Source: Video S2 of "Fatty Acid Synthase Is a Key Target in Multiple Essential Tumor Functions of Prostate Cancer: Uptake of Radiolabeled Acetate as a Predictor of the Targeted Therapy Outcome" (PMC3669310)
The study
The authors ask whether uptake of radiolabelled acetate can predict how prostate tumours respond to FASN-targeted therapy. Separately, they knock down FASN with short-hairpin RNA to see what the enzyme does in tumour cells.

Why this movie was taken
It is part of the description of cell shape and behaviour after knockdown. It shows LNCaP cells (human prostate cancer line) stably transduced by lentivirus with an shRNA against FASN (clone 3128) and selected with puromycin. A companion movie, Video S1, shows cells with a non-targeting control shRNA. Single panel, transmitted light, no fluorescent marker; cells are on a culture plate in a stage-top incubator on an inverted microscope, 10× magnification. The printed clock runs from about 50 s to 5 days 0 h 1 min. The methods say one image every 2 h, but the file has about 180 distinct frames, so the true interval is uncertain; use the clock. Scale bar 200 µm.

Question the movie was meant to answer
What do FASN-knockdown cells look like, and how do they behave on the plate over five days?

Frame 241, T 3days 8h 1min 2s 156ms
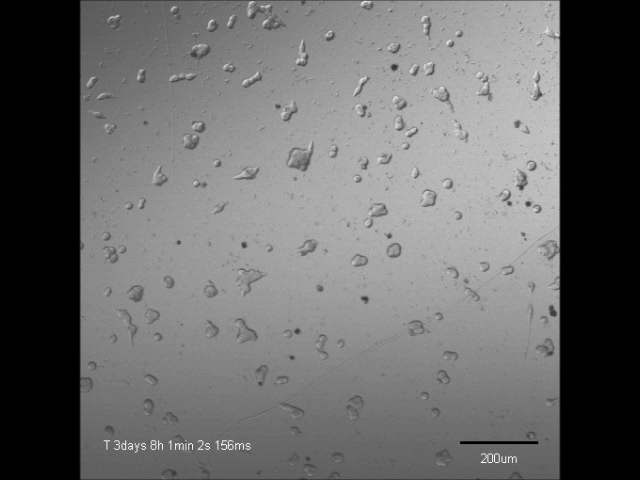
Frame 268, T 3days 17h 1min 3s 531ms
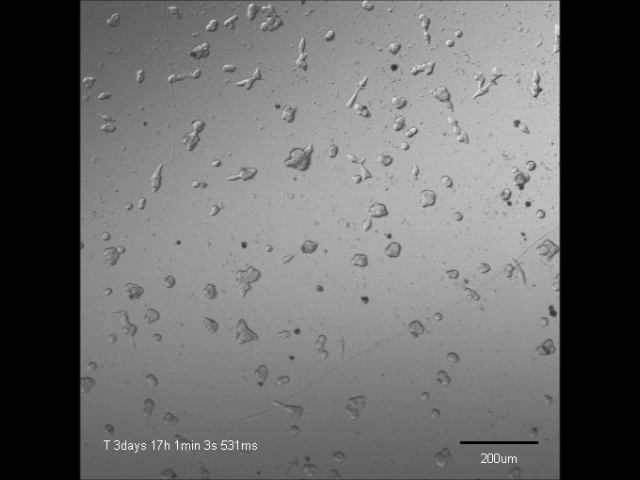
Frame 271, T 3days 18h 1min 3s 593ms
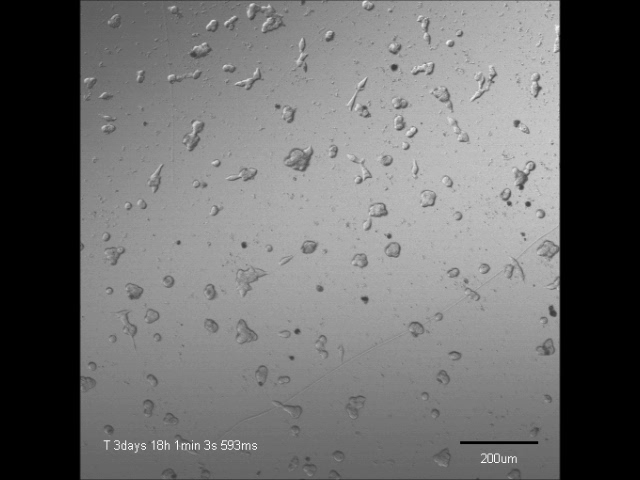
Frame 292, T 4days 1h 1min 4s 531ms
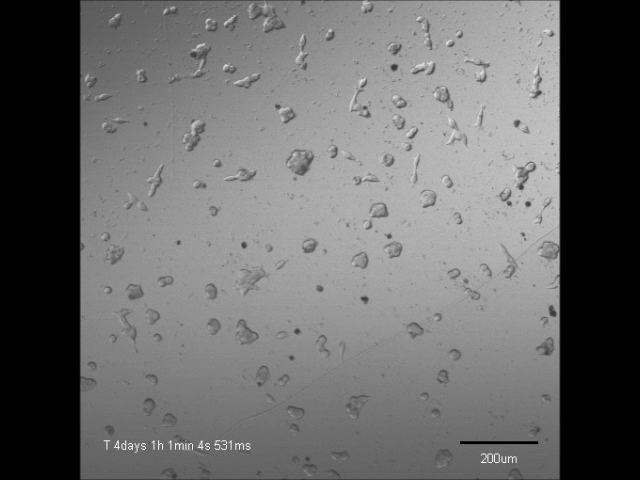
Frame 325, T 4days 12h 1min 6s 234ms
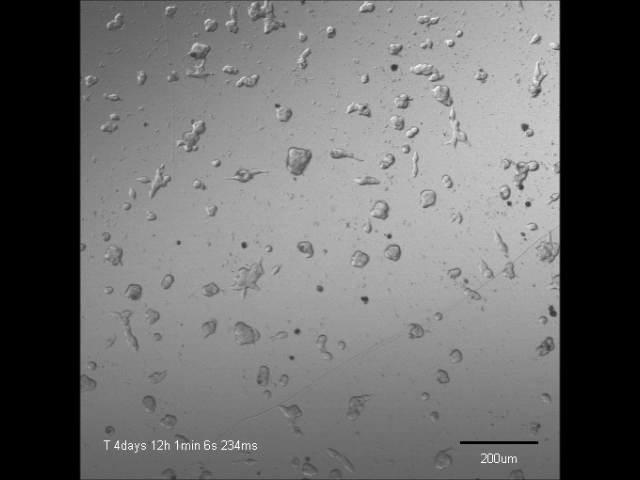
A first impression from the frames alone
Three neighbouring spheres stay inert for more than three days, then wake within about a day, each in a different order of spreading and dividing. Frames: all three cells are round and hold nearly the same place from the first hours until about 76-92 h. The first turns teardrop-shaped at about 80 h, becomes a long spindle, then rounds and becomes two bodies near 96-102 h. The second shows a tiny tail, lengthens at about 85 h and is a doublet by 96 h that stays round. The third stays round until about 92 h, is two-lobed by 96 h, and only then becomes angular (about 106 h). Inference: long rounding can be a live, reversible quiescent-like state, and release from rounding and cell-cycle progress are separable. Close timing in neighbours hints at a shared local or culture-wide trigger, slow recovery of lipid supply, or loss of knockdown. This narrows the summary's 'quiescent or dead' question, because at least these spheres were alive.

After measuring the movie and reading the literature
Three still, round cells later divide separately
Three neighbouring round prostate cancer cells with reduced fatty acid synthase sat still for over three days, then each divided, showing they were alive and had been enlarging rather than inert; whether anything woke them together cannot be settled.

What the movie cannot show comes first: it has no marker for cell cycle, FASN level or lipid, so cause is untested. The comparison with control cells did not hold up either. Knockdown singles seemed to wait longer (p = 0.02), but this vanished when control cells possibly touched by others were dropped or censored (p = 0.17 and 0.47).

What is seen is firm for three cells. Hourly strips follow all 3 of 3 in one place from the first hours, with no replacement. A puts out a point at 77-79 h, becomes a spindle, rounds at 95 h and is two bodies at 96 h. B compacts at 82 h and is two-lobed at 83 h, and stays a round doublet. C brightens at 93 h, splits at 94 h and turns angular only from 106 h. Thus 2 of 3 split without spreading first.

They were not inert. Fitted volume rose in 3 of 3. Defocus can inflate that fit, but fitting blur as well leaves rises of 1.63, 2.05 and 1.35-fold by 66-74 h. Enlargement is not special to cells that later change: most unchanged singles also grew, as did two long-waiting control cells. It does argue against a wholly dormant state, without excluding slow re-entry from quiescence.

Was there a shared trigger? Of 29 scored singles, 19 changed, at 6 to 102 h, and 10 did not before end, contact or darkening. There was no clear wave and no general clustering: 19 close pairs differed by 50.7 h against 50.6 h when shuffled (p = 0.50). One near neighbour never split and another split at 21 h. Yet this is the only scored trio within 140 µm, and shuffling matches its timing in only about 2% of runs. That test was framed after seeing the trio, and with wider limits of 180-300 µm a hit somewhere is expected in 13-61% of runs. I favour chance within a broad distribution, but local coordination stays open at about 20%.

The paper already says these cells became round and divided, and Fig. 5B shows a growing cluster. Division without spreading (PMC3535415), poor spreading after FASN loss (PMC7190568) and uneven exit from quiescence (PMC5567331) are known. What is left is a modest case: three motionless knockdown spheres were alive and could still divide after more than three days. Two of 14 control singles show comparable late release, so it is not shown to be an effect of FASN loss.

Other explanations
1. Local trigger shared by the trio: about 20%. For: 3 of 3 within 20 h, p about 0.02 for that compact trio, highest rate at 80-100 h. Against: post hoc choice, p rises with wider definitions, no general clustering, discordant near neighbours. A culture-wide trigger: about 5%; no wave.
2. Quiescence-like state (G0) with late re-entry: about 30%, can coexist with the main reading. For: no spreading for 75-92 h, then division. Against: 3 of 3 enlarged meanwhile. Not decisive without a cycle marker.
3. Loss of knockdown or lipid recovery: cannot tell. Bulk knockdown is partial (mRNA about 27%; protein about 48%); nothing is measured per cell, and control cells show late release too.
4. Incoming cells: under 3%.
5. Two-lobed forms from blebbing or death: about 8%. Against: persistent similar bodies, rounding before the split, later spreading in A and C.
6. Enlargement is optical: about 15%. For: fixed-blur fit is biased by defocus, and many non-changing cells also rise. Against: free-blur fit keeps the rise in 3 of 3, while cells 26 and 42 stay flat or shrink (0.97, 0.87).

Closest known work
Nearest: PMC3669310 (source, passages and figures opened): same cells round, dividing, less migratory; lacks single-cell timing.
PMC3535415 (passages opened): cycling cells complete the cycle without spreading if MAPK is active. Same: division without spreading, as in B and C. Differs: drug-disrupted cytoskeleton.
PMC7190568 (passages opened): FASN depletion reduces spread area in prostate cancer cells via Cdc42, rescued by palmitate. Differs: no multi-day division timing in passages read.
PMC5567331 (passages opened): heterogeneous quiescence exit in clonal rat fibroblasts, partly related to size. Differs: serum starvation.
PMC6423720 (abstract only): variable cycle-phase durations. PMC1913522 (abstract opening only): FAS knockdown in MDA-MB-435 cells.
Left as new: hour-by-hour timing for three FASN-knockdown spheres that were motionless for 75-92 h yet divided.

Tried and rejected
Went against my first reading: 
(a) Growth is not a marker of later change. Slopes at 8-52 h were positive in 11 of 11 cells with later events and in 5 of 7 without (intervals above zero); they did not differ (p = 0.21). In matched windows, six late-event against seven no-event cells: p = 0.63 (42-52 h), 0.18 (56-66 h), 0.008 (66-76 h) with fixed blur. With free blur, six against eight: p = 0.23, including one evident failed fit (cell 45, blur jumped to 2.18). 
(b) Two long-waiting control singles enlarged too (12.7 to 17.2 and 13.8 to 16.6 µm); four early ones showed no clear trend. 
(c) The knockdown-control delay failed both contact checks, so I dropped it. 
(d) The narrow trio test gave p about 0.02, so I no longer say 'nothing suggests' coordination. 
Discarded methods: threshold diameters (inflated) and a first sphere fit with the wrong shading sign (low r2). First event mixes splitting and spreading, roughly 12 and 7 of 19 by eye.

